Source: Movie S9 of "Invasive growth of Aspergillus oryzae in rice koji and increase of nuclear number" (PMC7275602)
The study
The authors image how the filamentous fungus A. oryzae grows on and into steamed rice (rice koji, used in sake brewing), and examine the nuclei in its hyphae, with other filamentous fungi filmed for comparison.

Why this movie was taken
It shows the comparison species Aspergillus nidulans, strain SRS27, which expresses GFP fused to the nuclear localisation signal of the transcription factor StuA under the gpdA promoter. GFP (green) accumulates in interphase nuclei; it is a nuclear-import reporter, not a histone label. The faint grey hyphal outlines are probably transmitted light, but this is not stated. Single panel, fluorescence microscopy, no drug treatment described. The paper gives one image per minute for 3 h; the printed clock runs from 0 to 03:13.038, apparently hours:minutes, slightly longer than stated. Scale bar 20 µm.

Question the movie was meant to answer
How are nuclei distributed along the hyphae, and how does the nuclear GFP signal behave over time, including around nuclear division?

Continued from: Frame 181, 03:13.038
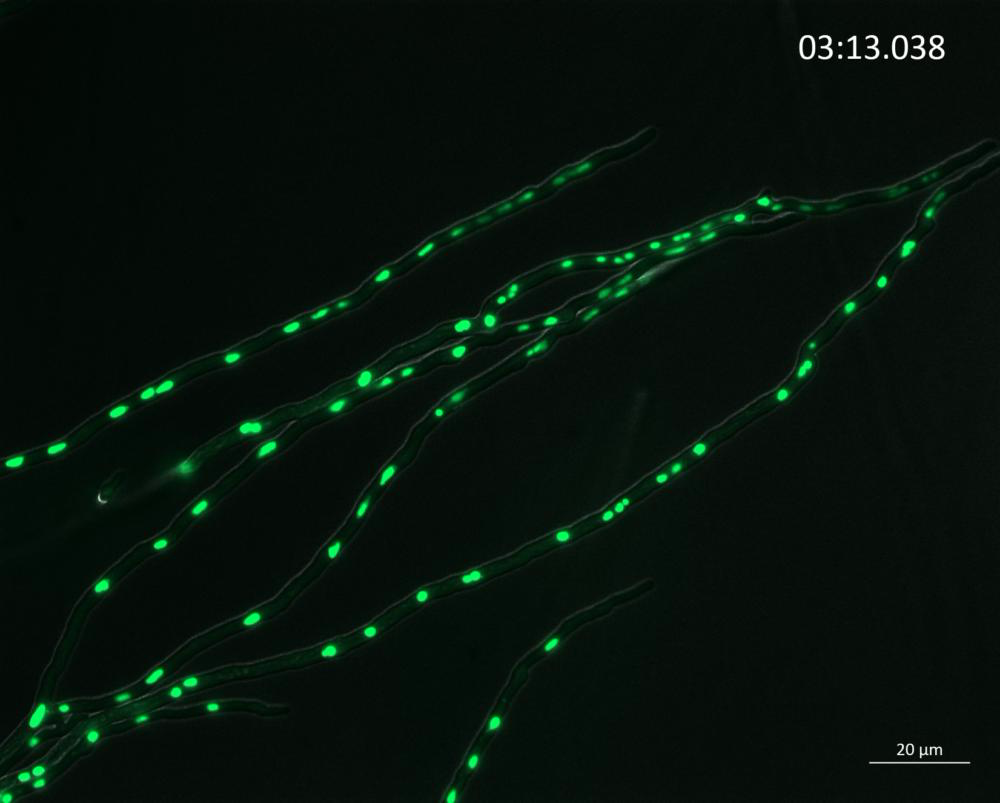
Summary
*A. nidulans* hyphae extend at their tips while motors, probably on microtubules, spread and shuffle many nuclei through shared cytoplasm. During interphase, nuclei import the GFP-NLS reporter. At mitosis they release it, and the re-forming nuclei import it again, which fits the semi-open mitosis known in this species (PMC4492595). The basal hypha released GFP at 13 min and the leftmost at 15 min, with nuclei back by about 21–22 min. Two sister branches followed together, releasing at 27–29 min with faint nuclei back at 34–35 min. The longest hypha released at 41–43 min and was recovering from 47 min. The uppermost hypha came last, with release at 138–146 min and recovery at 147–165 min, both sweeping tipward. No hypha was seen dividing twice.

Between divisions, nuclei drifted tipward overall but paired, parted and reversed within minutes. Most tips kept extending, the uppermost one even during mitosis, though the basal and isolated tips eventually stalled. The uppermost tip stalled and swelled at 10–14 min, split into lobes by 100 min, and resumed as one slender apex by 113 min. The longest tip likewise stalled at 37–44 min and around 97–107 min and each time regrew as a narrower apex.

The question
The movie answers most of the question clearly. Nuclei lie mostly in single file, with changing gaps and pairs, behind a nucleus-free apex (0, 1:40 and 3:13 frames). The signal stays nuclear for long periods, about 128 min in the longest hypha and 157 min in the leftmost. It then disperses into the cytoplasm within minutes and returns to small, faint nuclei about 5–8 min later in most hyphae and 10–14 min later in the uppermost, an event confined to one hypha or connected branches. The 46-min and 2:19–2:45 notes show this; in the 2:36 frame the rear is recovered and the front still hazy, beside GFP-filled neighbours. Division itself is only partly shown: chromosomes are unlabelled, and one-minute sampling and overlap limit counts. The best support is the rise from 5 to about 12 nuclei in the right sister branch and from about 11–15 to 22–25 in the uppermost hypha.

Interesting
1. Release began at the rear and moved tipward in the longest and uppermost hyphae, and in the uppermost one recovery followed the same order. In the right sister branch, however, a nucleus near the base released last. A CDK1-driven trigger starting subapically could explain the first two, with each nucleus running a similar timer. I am confident of the order but not of the mechanism. Image a CDK1 or cyclin B reporter with histone-RFP every few seconds, and locally perturb CDK1.

2. The wave differed several-fold in speed: about 135 µm in two minutes in the longest hypha (60–70 µm/min), but about 130 µm in eight minutes in the uppermost (about 16 µm/min), where recovery also took roughly twice as long. The slower hypha may hold nuclei less aligned in the cell cycle, or its mitosis may itself run slowly. I am confident of the difference but not of the cause, since each hypha divided once. Follow successive divisions in the same hyphae with an S-phase or CDK1 reporter.

3. Nuclei were not seen crossing the cross-line in the longest hypha, visible from about 81 min. A septum may separate nuclear populations. Elsewhere, the NIMA kinase keeps septal pores open in interphase and leaves them before mitosis, closing them (PMC8999480), so a septum could also confine mitotic signals. The lack of crossing is clear, but septum identity is probable and the pore's state a guess. Use a cell-wall stain and photoactivatable cytoplasmic GFP on each side.

